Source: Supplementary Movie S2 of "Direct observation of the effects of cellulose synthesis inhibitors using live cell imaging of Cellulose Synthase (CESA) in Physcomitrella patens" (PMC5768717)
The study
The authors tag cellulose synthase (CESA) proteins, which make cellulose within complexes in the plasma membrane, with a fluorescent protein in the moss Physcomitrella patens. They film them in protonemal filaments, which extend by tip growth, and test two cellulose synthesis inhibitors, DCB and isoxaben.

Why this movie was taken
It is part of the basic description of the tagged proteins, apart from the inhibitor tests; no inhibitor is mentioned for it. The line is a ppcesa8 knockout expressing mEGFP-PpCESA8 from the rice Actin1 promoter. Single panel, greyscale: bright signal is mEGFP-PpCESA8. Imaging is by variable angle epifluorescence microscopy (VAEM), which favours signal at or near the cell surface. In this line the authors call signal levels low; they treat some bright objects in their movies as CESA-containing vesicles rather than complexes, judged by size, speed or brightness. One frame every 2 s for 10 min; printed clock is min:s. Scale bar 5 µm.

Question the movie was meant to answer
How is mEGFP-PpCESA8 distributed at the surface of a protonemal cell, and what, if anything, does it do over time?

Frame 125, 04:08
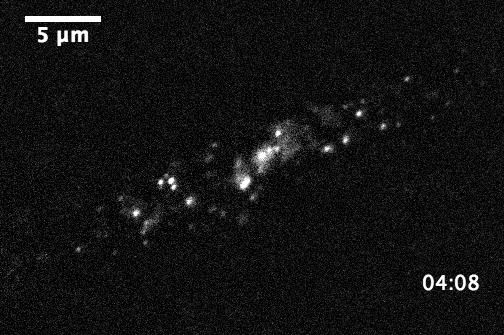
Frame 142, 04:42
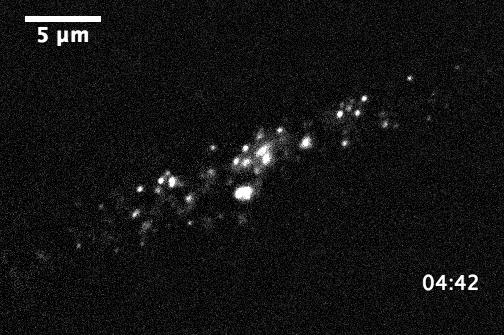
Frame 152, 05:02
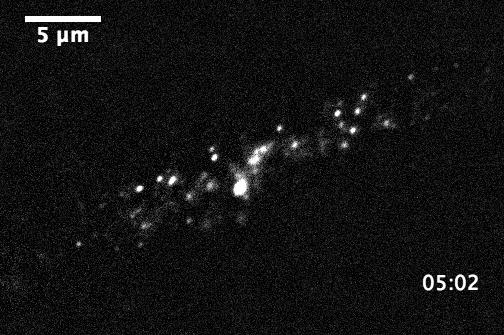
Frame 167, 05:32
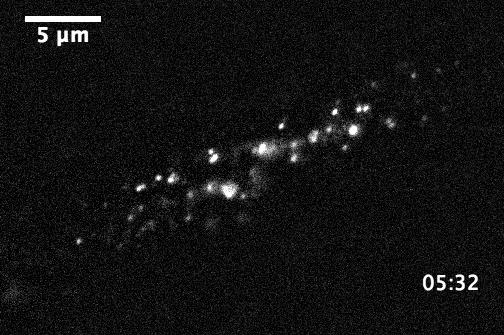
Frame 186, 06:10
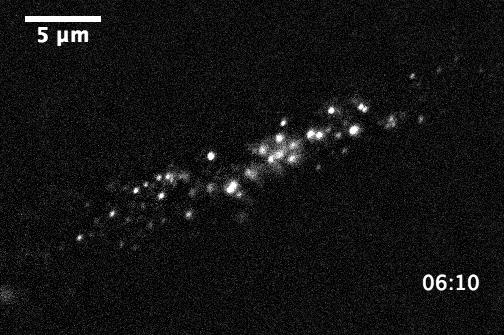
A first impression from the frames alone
A creeping CESA8 punctum appears to reverse direction in mid-run. Seen: from about 03:42-04:16 an isolated punctum creeps outward along the cell by about 0.5 µm, reaching its farthest point near 05:42. From about 06:00 a punctum at the same place creeps back along almost the same line and continues past the start, about 1.5 µm by 10:00. By eye both legs run at about 0.35 µm/min. No partner is obvious on either side at the turn, and the spot looks dimmer there. Notes 7-18 do not describe this. Known: a complex spinning out a microfibril is expected to be pushed one way and should not retrace its own product. Inference: it could be two opposed complexes, one fading as another becomes visible; two overlapping complexes that part, with one unseen; or a true reversal, which would suggest a track-bound motor or a switch of path. Local drift is unlikely because other isolated puncta do not reverse then. Positions are estimated from contact sheets.

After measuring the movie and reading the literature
A cellulose-making particle seems to turn back sharply
In one moss cell, a spot of tagged cellulose synthase appears, waits about 40 s, glides about 0.6 µm one way and then heads back within seconds along nearly the same line at nearly the same speed; it is probably one particle, and the source paper plots the event without comment.

What could not be tested comes first. No single-molecule identity test, microtubule marker or faster imaging exists here, and two measurements lean against a single particle: the spot dims unusually at its turn, and a two-spot fit is preferred there more often than elsewhere.

Cellulose synthase complexes are thought to be pushed through the membrane by the stiff fibril they spin, so one that runs back along its own path deserves a check. The movement is real. The spot appears at about frame 107, sits nearly still for about 40 s, runs outward 0.6 µm, turns at frame 172.7 ± 0.2 (about 05:43) and runs back 1.6 µm. Speeds are 361 ± 6 and 379 ± 1 nm/min, and a pause at the turn does not improve the fit. Neighbours do not reverse, so it is not drift.

Was it one particle or two? Nothing continues outward after the turn and nothing approaches before it, to about 2% of the spot's brightness. Brightness recovers to near its earlier level. A slow handover between two particles fits the path worse, but a handover within about 16 s fits nearly as well as a true turn. Chance would produce about 0.07 such handovers per movie if births and deaths are independent, and several sharp turns are seen. I favour one particle at about 75%, with a rapid swap at about 18%.

The legs merge near the cusp and lie 60-70 nm apart farther away. A tight hairpin by a polymerising complex would explain this without a motor or strict retracing, but that is inference; the cause of the turn is untested.

Under strict criteria 3 of 74 directed tracks in this movie turn sharply, this one included. In the CESA8 control S6, 3 of 109 qualify and 1 is clean. CESA5 movies gave 1 of 168 and 6 of 171 candidates, too crowded to trust. Inhibitor movies showed none but had only 2 and 3 moving tracks. I claim nothing beyond CESA8 in these two cells.

The source paper already plots this event: the yellow line in Fig. 2e starts at the turn and the left-most trace in Fig. 2f is this V, which I reproduced. The passages I read do not describe a reversal. From memory, U-turns without speed change were reported in Arabidopsis, but I could not find that paper to open it. What remains is the measurement and naming of an event already in print.

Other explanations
1. Rapid exchange of two opposed complexes, one fading as another appears at the same place (about 18%). For: the dip, and the two-Gaussian preference; a crossfade of 8 frames or fewer fits the path almost as well as an instant turn (SSE 6094 against 5569 nm², core rms 8.4 against 7.5 nm), so geometry cannot exclude it. Against: a slow crossfade of 24 frames fits clearly worse (9169); chance predicts 0.07 coincidences per movie, though that model assumes independent births and deaths, and a check found 3 looser death-birth pairs (within 3 px and 15 frames), which may be blinking or linking gaps; brightness matches before and after.
2. Two overlapping complexes that part, one unseen (about 2%). Against: no residual on the continuation.
3. Vesicle or track-bound motor cargo (about 4%). For: a track could allow reversal. Against: slow steady speed near the movie's median of 320 nm/min and a diffraction-limited spot; no microtubule marker, so not excluded.
4. Drift or stage artefact (under 1%). Against: neighbours do not reverse.

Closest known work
Nearest opened: PMC5768717, the source paper (passages, Figs 2 and 5, supplement). Same event, plotted in Fig. 2f; what is left as new is naming it a reversal, measuring its sharpness, speeds and hairpin offset, and counting similar turns.
Lead only, not opened: Duncombe et al. 2022, Plant Cell, whose abstract, from memory, says Arabidopsis CESA particles can complete U-turns without changing speed; four searches did not return it. If right, this is a moss case of the same behaviour.
PMC6161165 (opened, passages): automated tracking of Arabidopsis complexes, able to detect non-linear paths; no reversal in the passages. PMC5678151 (opened, passages): Brachypodium motility, no reversal found. PMC9477734 (opened, passages): rapid direction changes reported for fast small CESA compartments, not for slow steady complexes. PMC11641006 (opened, passages): moss cellulose synthesis, no such motion found.

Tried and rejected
Partner search on both extrapolated paths: nothing. Plateau at the turn: no improvement. Drift and repeated frames: excluded. One against two Gaussians: run, leans to two near the turn but is poorly specific. Crossfade model: excludes slow handover, not fast. Dip rarity: the dip is unusual, against me. A loose reversal survey gave many false hits in dense movies, so strict criteria were used. The 179° candidate at frame 57 in S2 failed the strict rms limit (83 nm over the whole curved track) and has a fainter spot beside it near the turn; not counted. Of the counted S2 turns, the one at frame 96 is a 150° fitted turn by a dim particle and the one at frame 122 later meets a brighter spot. The 2 s frame interval was assumed for S1, S3, S6, S7 and S8 speeds. Could not be run: microtubule marker, faster imaging, a single-molecule identity test, or a DCB control with moving particles.

